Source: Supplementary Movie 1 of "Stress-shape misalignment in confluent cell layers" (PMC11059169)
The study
The authors grow confluent islands of MDCK type II cells (dog kidney epithelium), nominally 1 mm across, on soft polyacrylamide gels (6 kPa). They measure cell shape orientation from cell images, and the principal axis of contractile stress by monolayer stress microscopy, and compare the two.

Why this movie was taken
It shows one untreated island over time as a computed map, not raw microscopy. Short black lines give the local long axis of cell shape. Colour reports the angle between shape axis and contractile stress axis: red, below 45° (called contractile); blue, above 45° (called extensile). Yellow symbols mark +1/2 and green symbols −1/2 topological defects, points where differently oriented cells meet and the alignment is frustrated. The pale outline between colours is not explained. Single panel; 47 frames, 15 min apart, with a printed clock from 0 to 690 min. Scale bar 100 µm.

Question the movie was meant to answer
How are the two angle classes and the defects arranged across the cell layer, and what, if anything, changes over time?

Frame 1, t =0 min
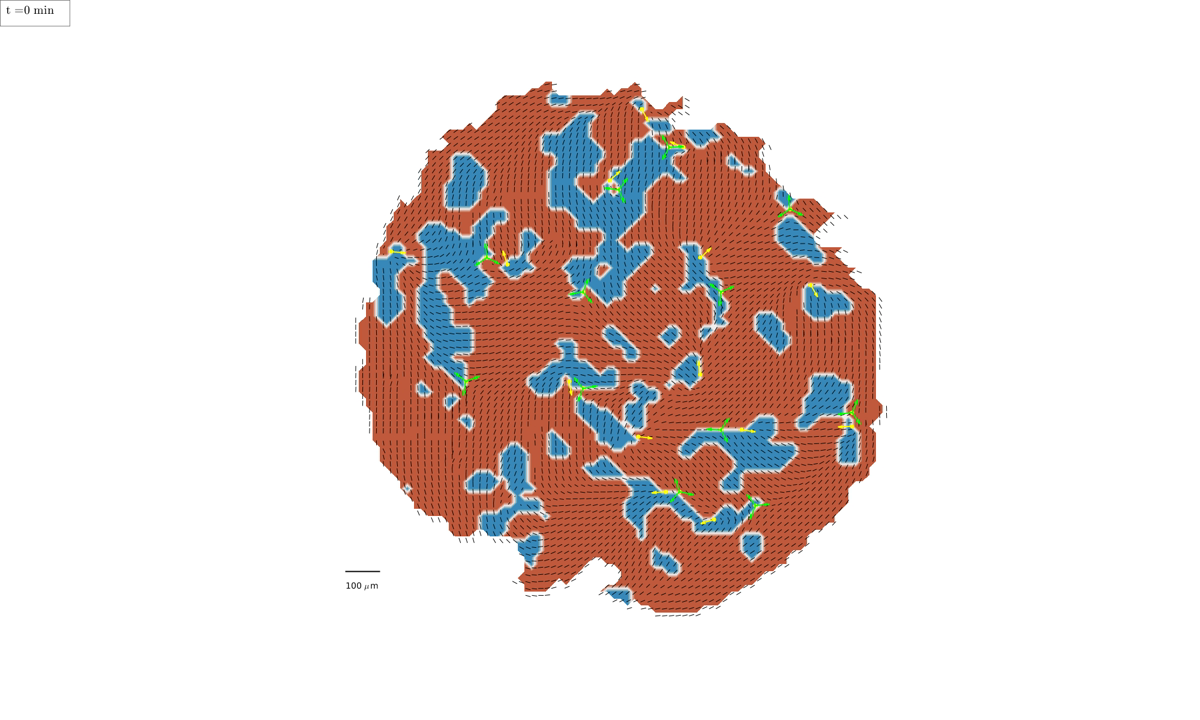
This epithelium is a sheet of MDCK cells that pull on the soft gel through focal adhesions and on one another through cadherin junctions, using actomyosin. In a common mechanical model of epithelia, a cell's stress and shape axes coincide (PMC5978812), and stress fibres along a cell's length would favour the same. Shape and stress can still diverge, for example when cells are squeezed or sheared by moving neighbours. The experiment asks where each relation holds and whether it lasts.

At 0 min about three quarters of the island, which is roughly 1.5 mm across by the scale bar, is contractile-class, with cells elongated within 45° of the main tension axis. The extensile class forms a scattered minority of patches, from tens to a few hundred micrometres across, so the larger ones probably span many cells. Shape is ordered over long distances, and cells along much of the margin lie parallel to the edge. Every defect, of either sign, lies on or within about 25 µm of an extensile patch, though some sizeable patches contain none. Part of that link is geometry: the shape axis turns through 180° around a ±1/2 defect, so unless the stress axis turns with it, some cells there must exceed 45°. The map shows angle, not tension strength; "extensile" does not mean these cells push.

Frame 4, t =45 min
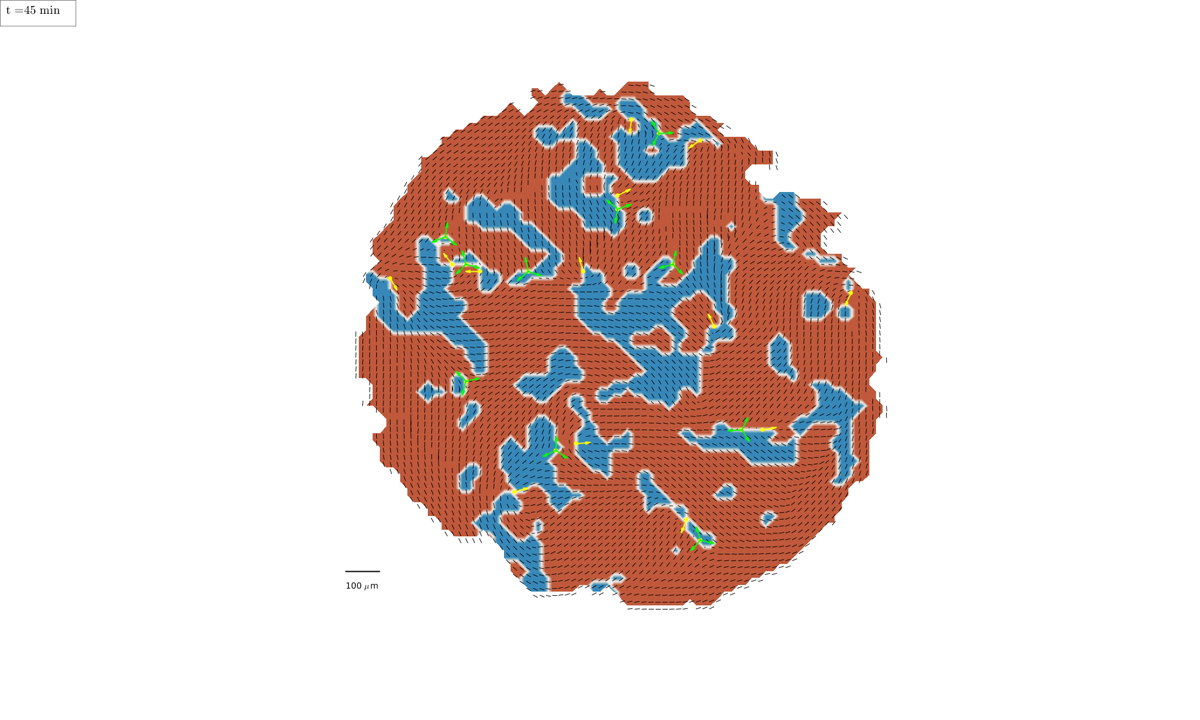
The contractile class still dominates, but the cells do not hold their class for long: within 45 min the extensile patches have been redrawn while their total share stays near 23%. Near the centre, small separate patches are replaced by a growing one that joins neighbouring patches into a domain about 500 µm across. Meanwhile the large patch toward the top shrinks and splits.

MDCK cells typically move at around 20 µm/h (PMC13469578), only about a cell length or two in this time, so the cells probably switch class in place rather than carry it across the island. Myosin pulling and neighbour movements could rotate the local stress axis faster than cells reshape. Long-range shape order largely persists, which fits, but the stress axis is not drawn, and near 45° or in nearly isotropic stress a small change suffices.

One ±1/2 pair persists beside a lasting extensile patch on the lower right. Below the centre, a brief defect cluster thins out, possibly by pair annihilation. The central domain's interior holds few defects, so mismatch can extend well beyond them.

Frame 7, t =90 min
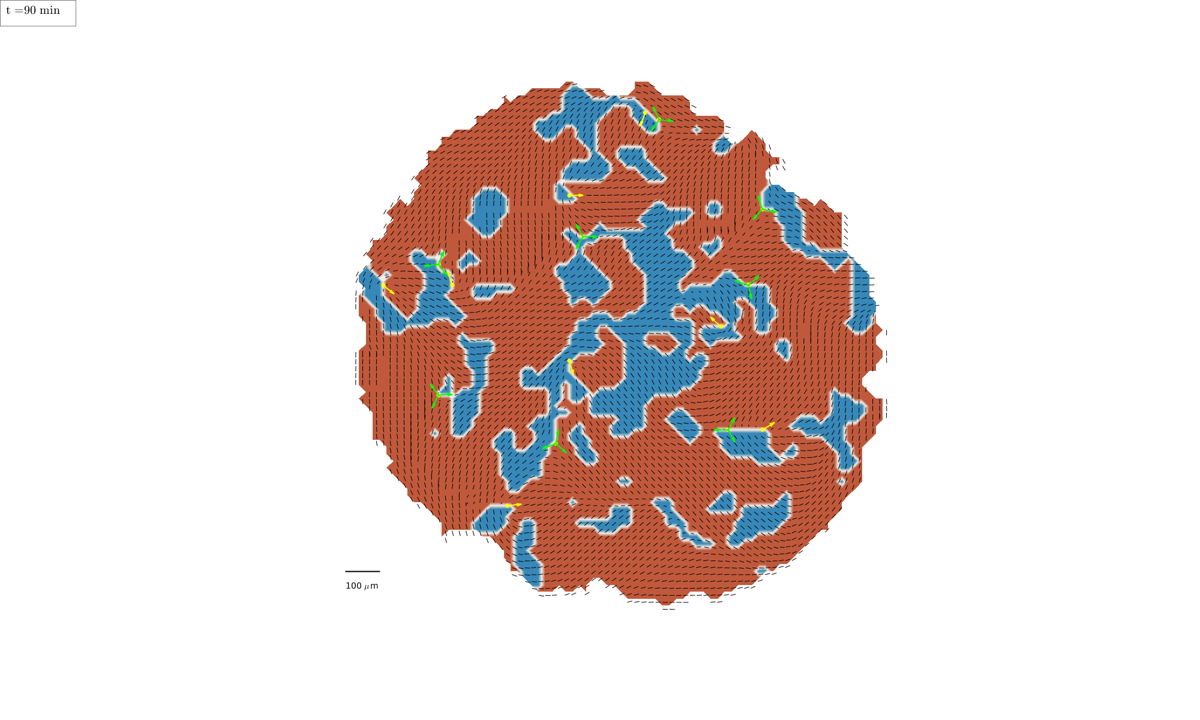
The epithelium now shows two timescales: the central extensile domain persists as a region, while its borders turn over every 15 to 30 minutes. It bulks up around 75 min, then thins and links with patches toward the lower left, so by 90 min it spans nearly 1 mm. Tension passed through cadherin junctions probably keeps neighbours' stress axes correlated over many cells, so groups switch class together.

Defects turn over faster. Near the upper-right margin several of both signs appear by 75 min, but only one −1/2 remains there at 90 min, beside an extensile strip that now follows the edge. Opposite signs vanishing together would fit annihilation as cells realign, though smoothing of the shape field could also remove weak defects. Toward the lower margin the defects are gone while extensile patches remain, strengthening the view that mismatch does not need a defect. The lower-right ±1/2 pair is the exception, still on the edge of its patch.

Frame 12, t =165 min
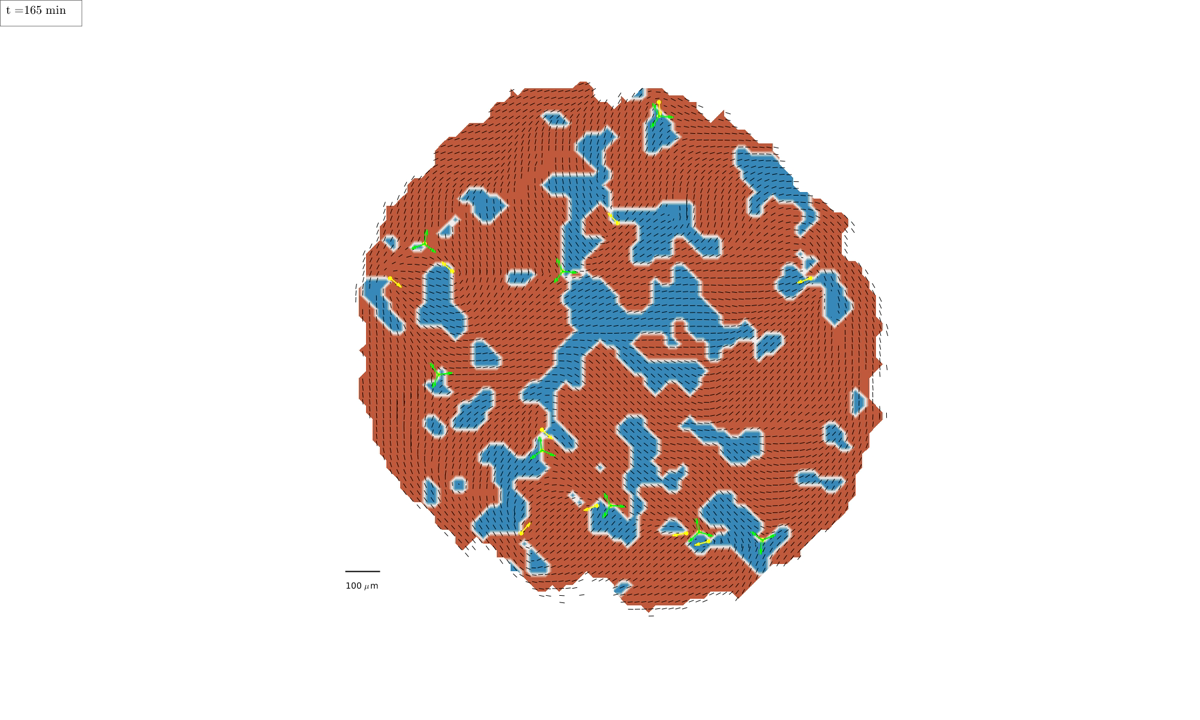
The epithelium re-forms the central extensile domain in roughly the same region after losing part of it. By 120 min the domain has shrunk to a curved band cut off from the lower-left patches; it then regrows, and by 165 min its pieces form an almost continuous track from near the top through the centre to the lower left, parted only by hairline gaps where defects sit. Recurrence suggests a local bias lasting hours, perhaps a sustained shape pattern or uneven traction under the sheet, while myosin fluctuations move the borders.

Some defects resist the general turnover: on the left flank, a +1/2 at the margin and a −1/2 below it persist, and a nearby pair drops out at 105 min and returns in place, as weak order near the detection limit might. The lower-right pair vanishes by 105 min, yet its patch remains. Near the lower margin, defects appear where extensile patches already lay. Mismatch can therefore outlast or precede defects, though which drives which stays open.

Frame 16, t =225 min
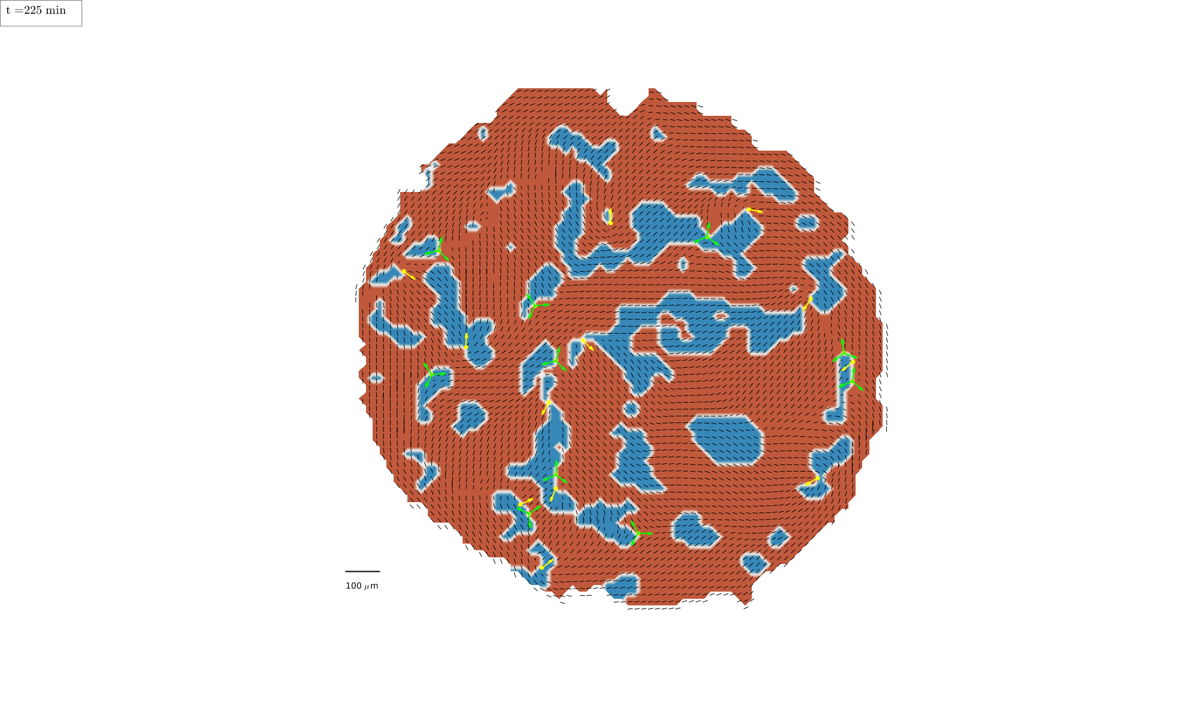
The epithelium breaks its connected extensile domain apart. The neck to the lower left pinches at 180 min and is cut by 195 min; by 210 min a corridor of contractile-class cells parts the upper arm from the central band, and it is wider at 225 min. Mismatch persists near the centre, consistent with a local bias there, but the links are fragile, probably because cells in them sit near the 45° cutoff.

Left of the centre, defects of alternating sign line up along the broken neck, where steep cells meet differently tilted ones. This suggests a seam between two shape-ordered groups.

Mismatch does not depend on a defect being present. On the lower right, one patch precedes a ±1/2 pair, outlasts it and stays compact; nearer the margin, a defect cluster disappears by 195 min as its large patch breaks into remnants about 130 µm long or less. On the left flank, a +1/2 seems to jump about 200 µm in 15 min, too far for crawling cells, so small reorientations, or loss and replacement, are likelier.

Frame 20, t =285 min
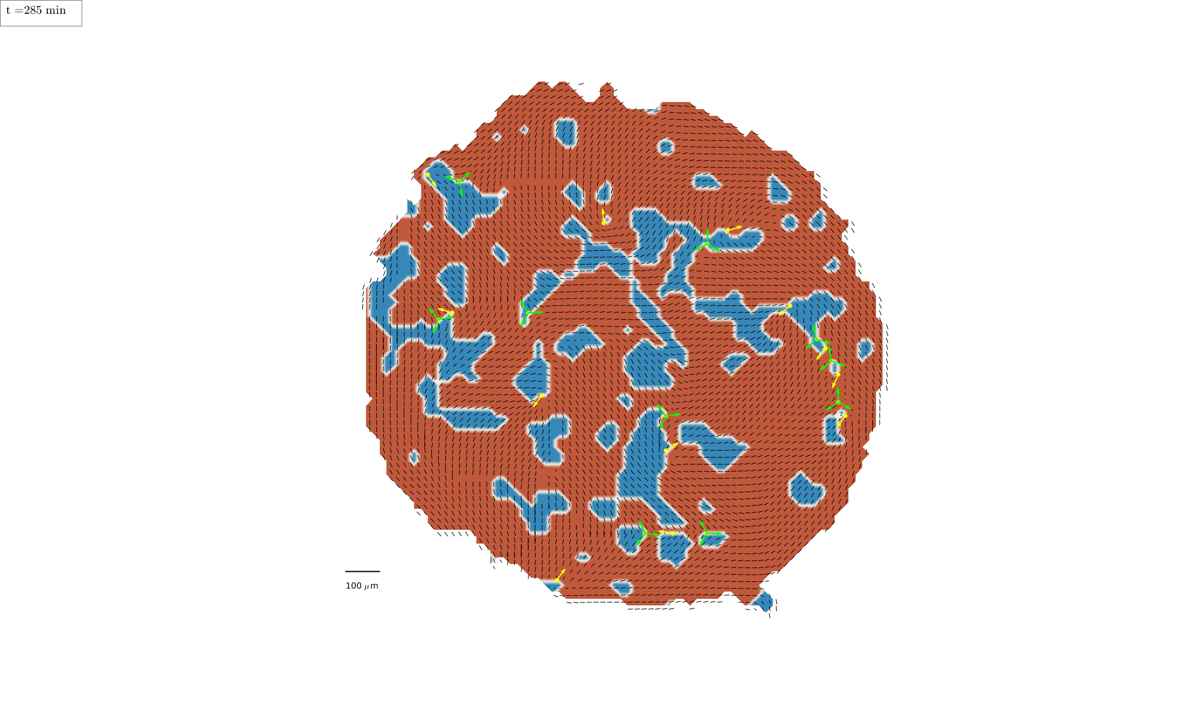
The epithelium loses mismatch and then rebuilds part of it: the extensile share falls from about 21% at 225 min to 17% at 255 min, as the central band breaks up, and is near 19% at 285 min. A central domain re-forms at 270 min, and by 285 min a thin diagonal strip links what remains to the upper arm. Such fast switching favours stress axes rotating near 45° over cells travelling.

Some defects outlast these links. Left of the upper arm, a −1/2 holds its place at the tip of a patch that repeatedly joins and leaves the arm, and a +1/2 near the top also stays. Shape frustration there is probably stable while the stress around it fluctuates.

Left of centre, the seam's opposite-sign cluster collapses between 255 and 270 min, leaving one +1/2, as annihilation would. Near the right margin, a chain of alternating defects appears by 285 min, and even where contractile-class cells surround it, each defect lies beside a small extensile patch, as expected if the stress axis does not turn with the shape axis. Below the centre, an existing patch acquires a ±1/2 pair that persists from 255 min.

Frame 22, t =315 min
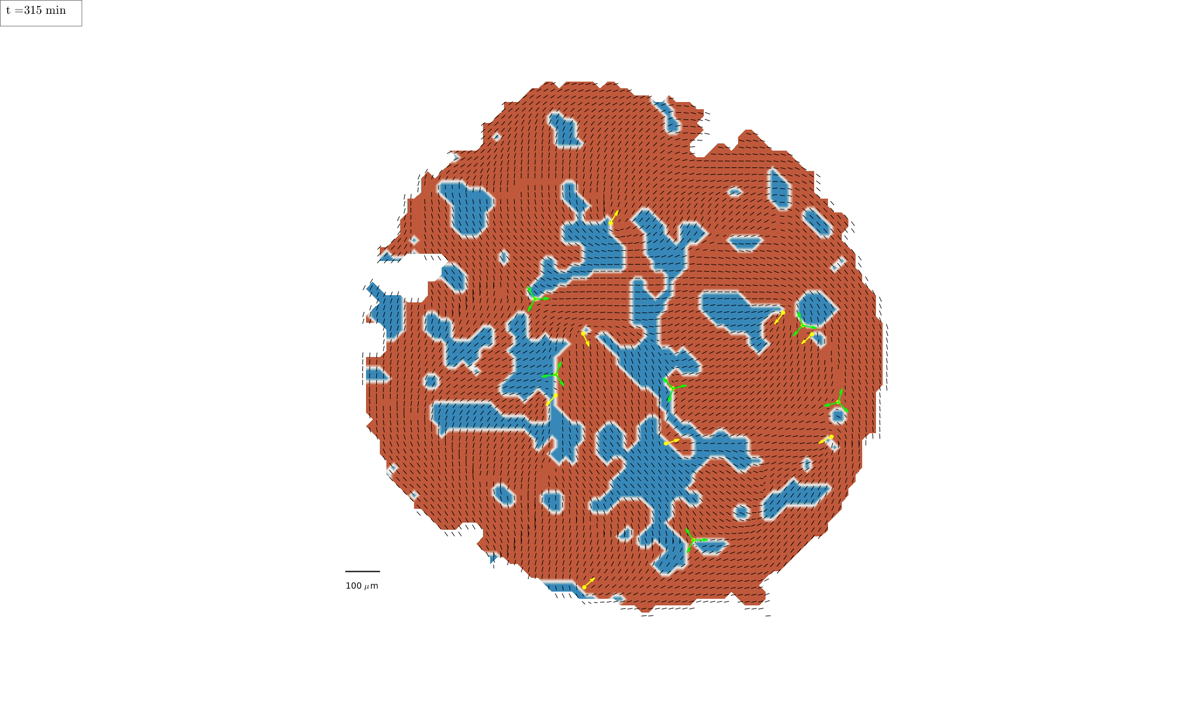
The epithelium now joins its central extensile domain to the patch below it. The two touch by 300 min, and by 315 min a narrow-necked chain about 1 mm long runs from the upper right through the centre toward the lower margin. The upper-left arm has meanwhile detached. Cells probably switch class together because junctions share tension, while weak links shift as stress rotates around 45°.

The ±1/2 pair at the new junction persists while its members separate from about 100 to 160 µm. It shows no sign of annihilating, and cells between the two have probably reoriented.

Left of centre, the seam's lone +1/2 stays, and a −1/2 and another +1/2 appear nearby by 315 min, consistent with pair creation along that frustrated boundary. The right-margin chain vanishes by 300 min and partly returns, suggesting weak order. The upper-left margin pair disappears, but its patch survives. New marginal notches may be missing map data, since shape lines remain in parts of them.

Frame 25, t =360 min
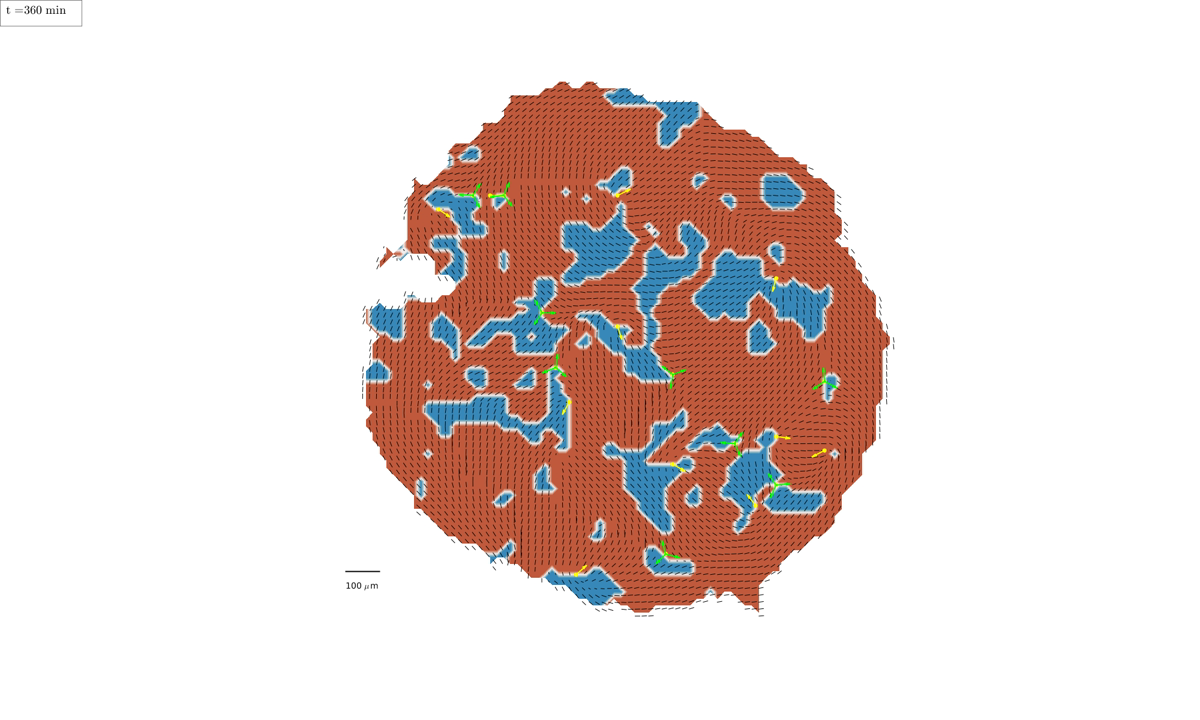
The epithelium swaps the links between its extensile domains while their cores stay roughly in place. By 330 min the long chain has broken, and the central domain instead arches into the left seam. By 345 min that arch is cut and the lower patch joins the left-hand bar; by 360 min that link is gone too, and the centre rejoins the upper-right arm. This supports bridge cells probably sitting near 45°, where slight stress rotation switches them.

The pair below the centre disappears at 345 min, and at 360 min a ±1/2 pair is found there again, now about 270 µm apart; the left seam's pair also drops out and comes back. Weak order repeatedly crossing the detection limit is likelier than defects travelling. The −1/2 left of the upper arm persists throughout.

On the lower right, extensile patches enlarge and merge before an alternating four-defect cluster appears at 360 min, so mismatch again precedes most of the local defects.

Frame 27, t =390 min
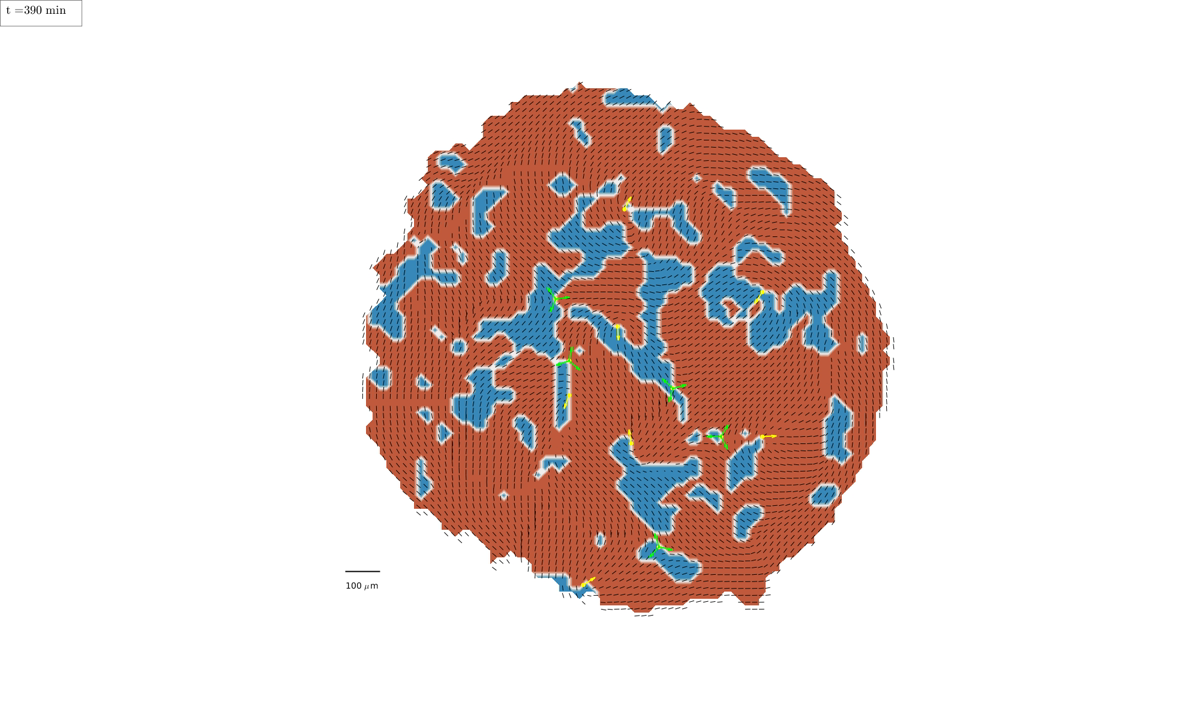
The epithelium keeps a stable frame of frustrated shape while mismatch is rewired around it. At the left seam, a −1/2 in its patch and a ±1/2 pair along the narrow strip below hold nearly in place for 30 minutes, as do the +1/2 and −1/2 along the central band. The links change faster: the upper arm joins the central domain around a contractile-class pocket at 375 min, then separates and reaches the seam patch by 390 min. Probably shape changes slowly at these sites while fluctuating myosin tension rotates the stress axis nearby.

Elsewhere frustration is fragile. The left-flank defects vanish by 390 min. At lower right, the cluster rearranges toward the margin, then mostly disappears, leaving a defect-free extensile patch; annihilation and weak order both fit.

The deep left-margin notch is mapped again by 390 min. Cells could hardly crawl across it in 15 minutes, which supports missing data rather than retraction.

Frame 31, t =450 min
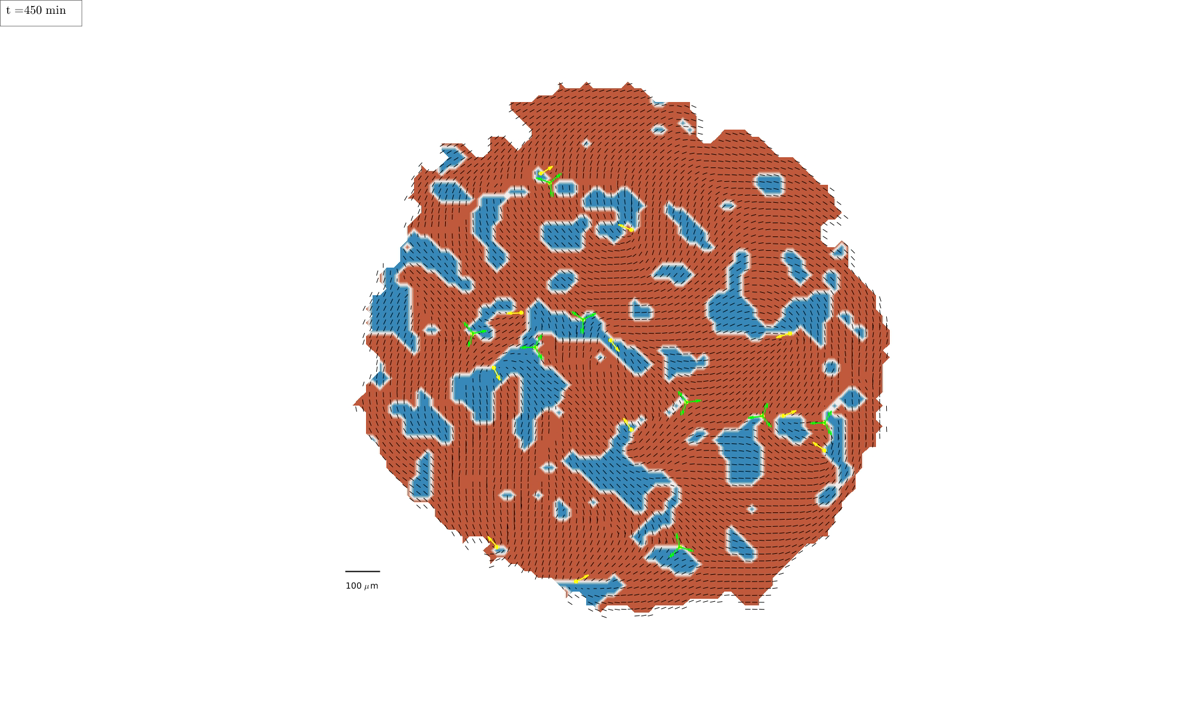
The epithelium dissolves the upper-right part of its central extensile domain and concentrates mismatch around the left seam. The vertical arm separates from the central band by 405 min and shrinks to remnants by 450 min. The seam domain spreads into the band at 420 min, largely breaks up at 435 min, then partly re-forms. Rotating stress near 45° still fits best.

Some shape frustration outlasts these swings. Below the centre, a +1/2 holds its place while the extensile patch withdraws from it and later returns. The band's lower −1/2 also persists as mismatch retreats, leaving only a thin row of extensile specks touching it.

The seam's strip pair widens to about 190 µm, closes to roughly 40 µm at 435 min and is gone by 450 min, a better case for annihilation than earlier losses. Toward the lower right margin, an alternating four-defect chain lasts from 435 to 450 min, perhaps another seam between differently oriented groups.

